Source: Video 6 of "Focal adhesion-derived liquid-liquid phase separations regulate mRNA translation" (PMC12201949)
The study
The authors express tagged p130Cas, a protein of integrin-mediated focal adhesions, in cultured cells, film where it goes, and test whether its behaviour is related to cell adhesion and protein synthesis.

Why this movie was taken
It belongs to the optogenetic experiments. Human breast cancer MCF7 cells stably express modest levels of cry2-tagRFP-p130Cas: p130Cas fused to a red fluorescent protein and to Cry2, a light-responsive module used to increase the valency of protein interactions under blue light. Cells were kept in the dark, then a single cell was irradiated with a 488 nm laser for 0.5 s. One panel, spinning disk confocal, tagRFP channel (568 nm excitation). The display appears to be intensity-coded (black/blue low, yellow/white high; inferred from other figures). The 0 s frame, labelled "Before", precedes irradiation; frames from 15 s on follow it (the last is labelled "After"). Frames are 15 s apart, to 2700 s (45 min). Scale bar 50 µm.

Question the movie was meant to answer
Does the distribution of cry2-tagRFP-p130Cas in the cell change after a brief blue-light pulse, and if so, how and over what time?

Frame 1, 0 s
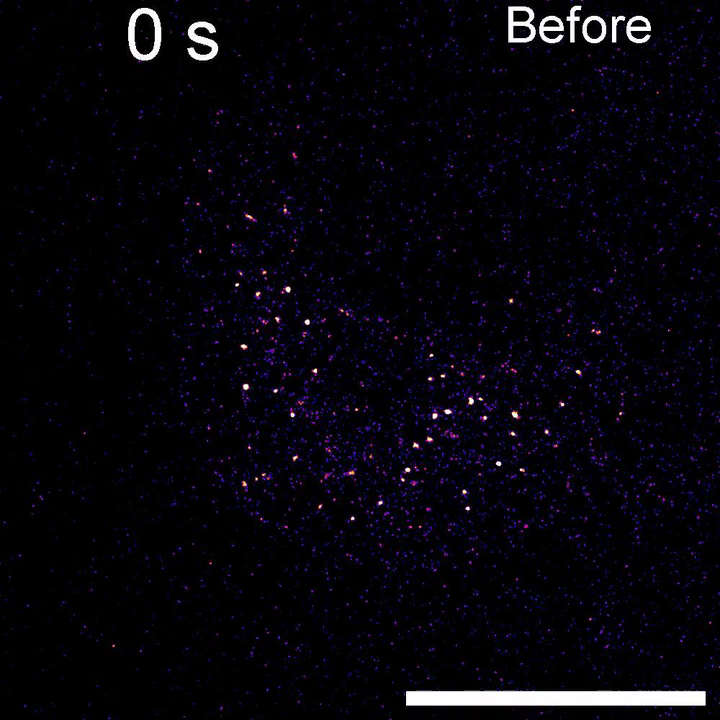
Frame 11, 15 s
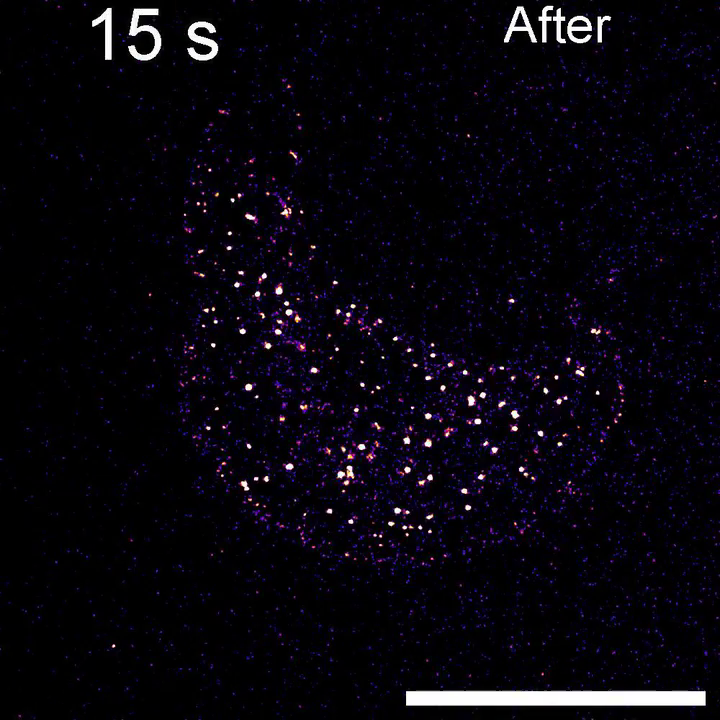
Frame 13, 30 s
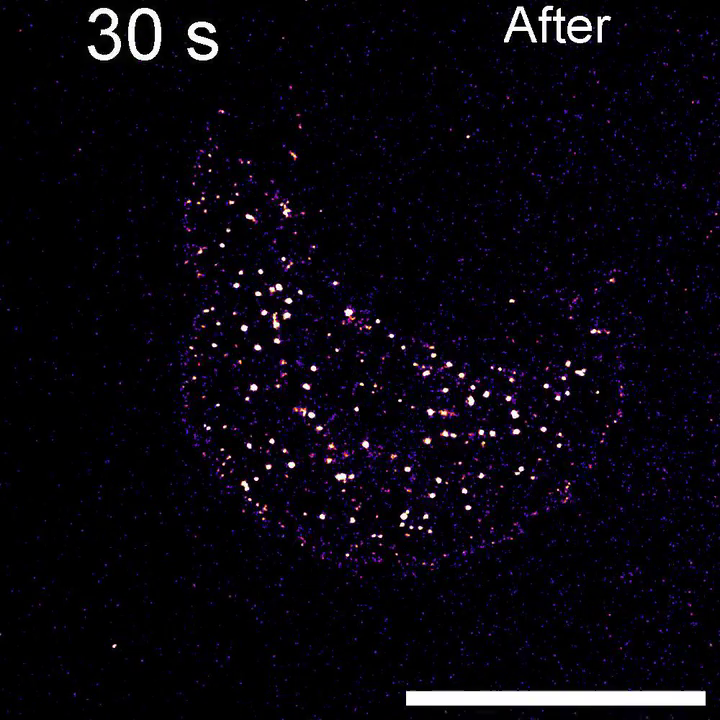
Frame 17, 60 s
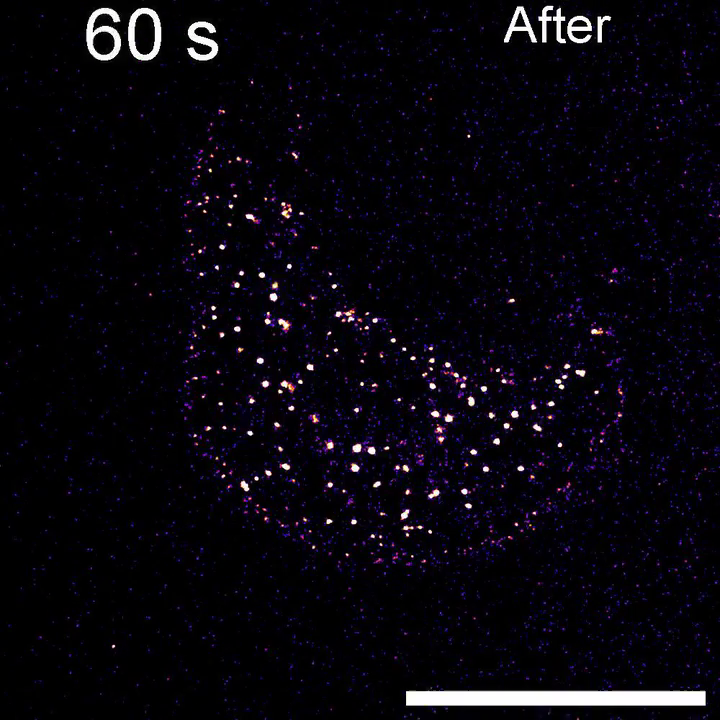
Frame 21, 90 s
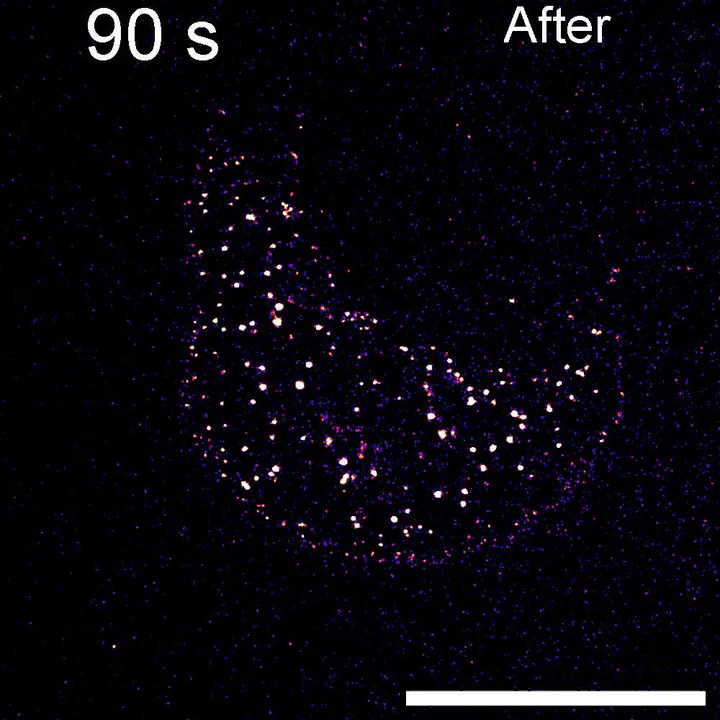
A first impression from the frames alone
The cell stays nearly in place while p130Cas is clustered, then moves toward its convex side as clusters dissolve and the dispersed pool is back. Frames: the outline changes little for about the first 15 min. From about 15-20 min the arm empties, the concave rear pulls in and the nucleus and convex side advance, reaching roughly 1 µm/min later. The dispersed signal had regained its dark level by about 6-7 min, and most small clusters were gone by then or soon after. Established: p130Cas signalling through Crk promotes migration in other cells. Inference: light clustering may transiently sequester p130Cas or disturb adhesion turnover, with movement following release; alternatively, clustering may trigger delayed rear release. Spontaneous polarity of an already crescent-shaped cell and phototoxicity are equally open, since there is only one pre-pulse frame and one cell.

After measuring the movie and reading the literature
Cell front stalls, then crawls as p130Cas clusters dissolve
In one filmed cell, after a flash of blue light clumped the adhesion protein p130Cas, the rounded front failed to advance for about 12-15 minutes while the upper arm was already emptying, and then crawled forward as the clumps disappeared; one cell without a control recording cannot show that the clumps held it back.

The claim is that this MCF7 cell holds still while p130Cas is clustered and moves once clusters dissolve. The limits come first: it is 1 of 1 cell, with one dark frame, and the tests of cause (dark pre-imaging, unilluminated cells, Cry2-tagRFP alone, repeated pulses) cannot be run on the material supplied.

The later movement is real. The bottom front has a knee at 12-15 min at three thresholds and then advances 0.6 µm/min; the left margin agrees but is noisier. The best-measured part of the rear accelerates from 0.17 to 1.2 µm/min near 22 min, and the body travels about 22 µm from 14 to 44 min. Spots left outside the cell shift by about 1 µm at most, so the stage did not move.

The stillness is only partly real. The upper arm loses signal and retracts from the first minutes, and the rear creeps throughout. Surviving marginal spots slide inward by about 1 µm. A better description is a stalled front with a slowly contracting arm and rear, followed by faster whole-cell movement.

Clusters rise from 64 to 188 and decay with a half-time near 6 min. Marginal ones go faster, near 3 min, and only 2 of 31 are counted by 10 min. The front therefore moves after most marginal clusters have gone. The statement that the dispersed pool is depleted and then restored is not established: the dark frame lies only about 1 SD above the first 4 minutes.

Cause is untested. The cell was a crescent before the pulse, so it may have been crawling in bouts; scattered onsets argue against a single release switch. Blue light alone changes PC3 motility in both directions, and the paper's light control concerns translation. In favour of restraint by clustering, p130Cas signalling promotes protrusion and adhesion turnover in fibroblasts.

The source paper already draws the displacement: Fig. 8E outlines are unchanged to 600 s and shifted at 1800 and 2700 s, but its text discusses only droplets. Releasing stored Vav2 by light to drive protrusion is the nearest opened precedent. What is left as new is timing in one cell. I rate spontaneous crawling most likely (about 50%) and restraint by clustering about 17%. Eight cells were counted for Fig. 8F; tracking their edges, with dark pre-imaging of new cells, would be a cheap test.

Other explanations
1. Clustering transiently restrains the cell and release lets it move (about 17%). For: front does not advance while clustered; marginal spots decay first and are nearly gone by 10 min, before the knee at 12-15 min; p130Cas signalling promotes protrusion and adhesion turnover in Cas-null fibroblasts given it back. Against: the arm and rear move while clustered; no significant fall in the dispersed pool; only 1 cell.

2. Light itself (0.5 s 488 nm plus repeated 568 nm) alters motility (about 18%). For: blue light raises or lowers PC3 motility depending on intensity. Against: no direct evidence in this cell; the paper's light control covers protein synthesis in wild-type MCF7 under LED, not motility.

3. Clustering triggers contraction and delayed rear release (about 10%). For: arm retraction from the start and inward slide of surviving marginal spots. Against: no pre-pulse rate to show they began with the pulse.

4. Display or imaging effect (about 5% for the whole motion). Drift is excluded. Fading marginal spots create false retreat at high threshold, and a thin p130Cas-poor lamella could be missed early, so the knee time is uncertain by several minutes.

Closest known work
Nearest opened:
PMC12201949 (source, opened): same cell, displacement visible in Fig. 8E outlines; no link between clusters and movement is made. Left as new: only the measured timing (front knee, early arm loss, faster loss of marginal spots) in 1 cell.
PMC12234719 (opened, passages): RELISR; light releases Vav2 from condensates and protrusion follows, collapsing as clusters re-form. Same store-and-release logic; different protein, opposite light sense, controls present.
PMC2956669 (opened, passages): p130Cas signalling raises migration, leading-edge protrusion and adhesion turnover in Cas-null fibroblasts; genetic, not reversible clustering.
PMC8718804 (opened, passages): blue light changes PC3 motility in a biphasic way; supports rival 2.

Abstracts only, not opened: PMC6406598 (LARIAT) and PMC9763335 (optoSynC), Cry2 clustering as reversible inhibition, other targets; PMC8791637 and PMC10435235, p130Cas condensates or clusters in early adhesion assembly.
No test of reversible p130Cas clustering against cell speed appeared in 7 searches, which reach titles and abstracts only.

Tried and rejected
A droplet-masked area segmentation suggested the left front retreats about 5 µm by 14 min; at low threshold it does not, so this is mostly fading of marginal spots, though surviving spots do slide inward. Recovery of the dispersed pool at 6-8 min, which I first treated as compatible, was downgraded because the initial fall is not significant. Two-slope fits were uninformative for two rear bands and the nucleus. Stage drift tested and rejected. Repeated frames are encoder duplicates. No statistic relating clusters to speed was attempted: one cell with one-way trends.

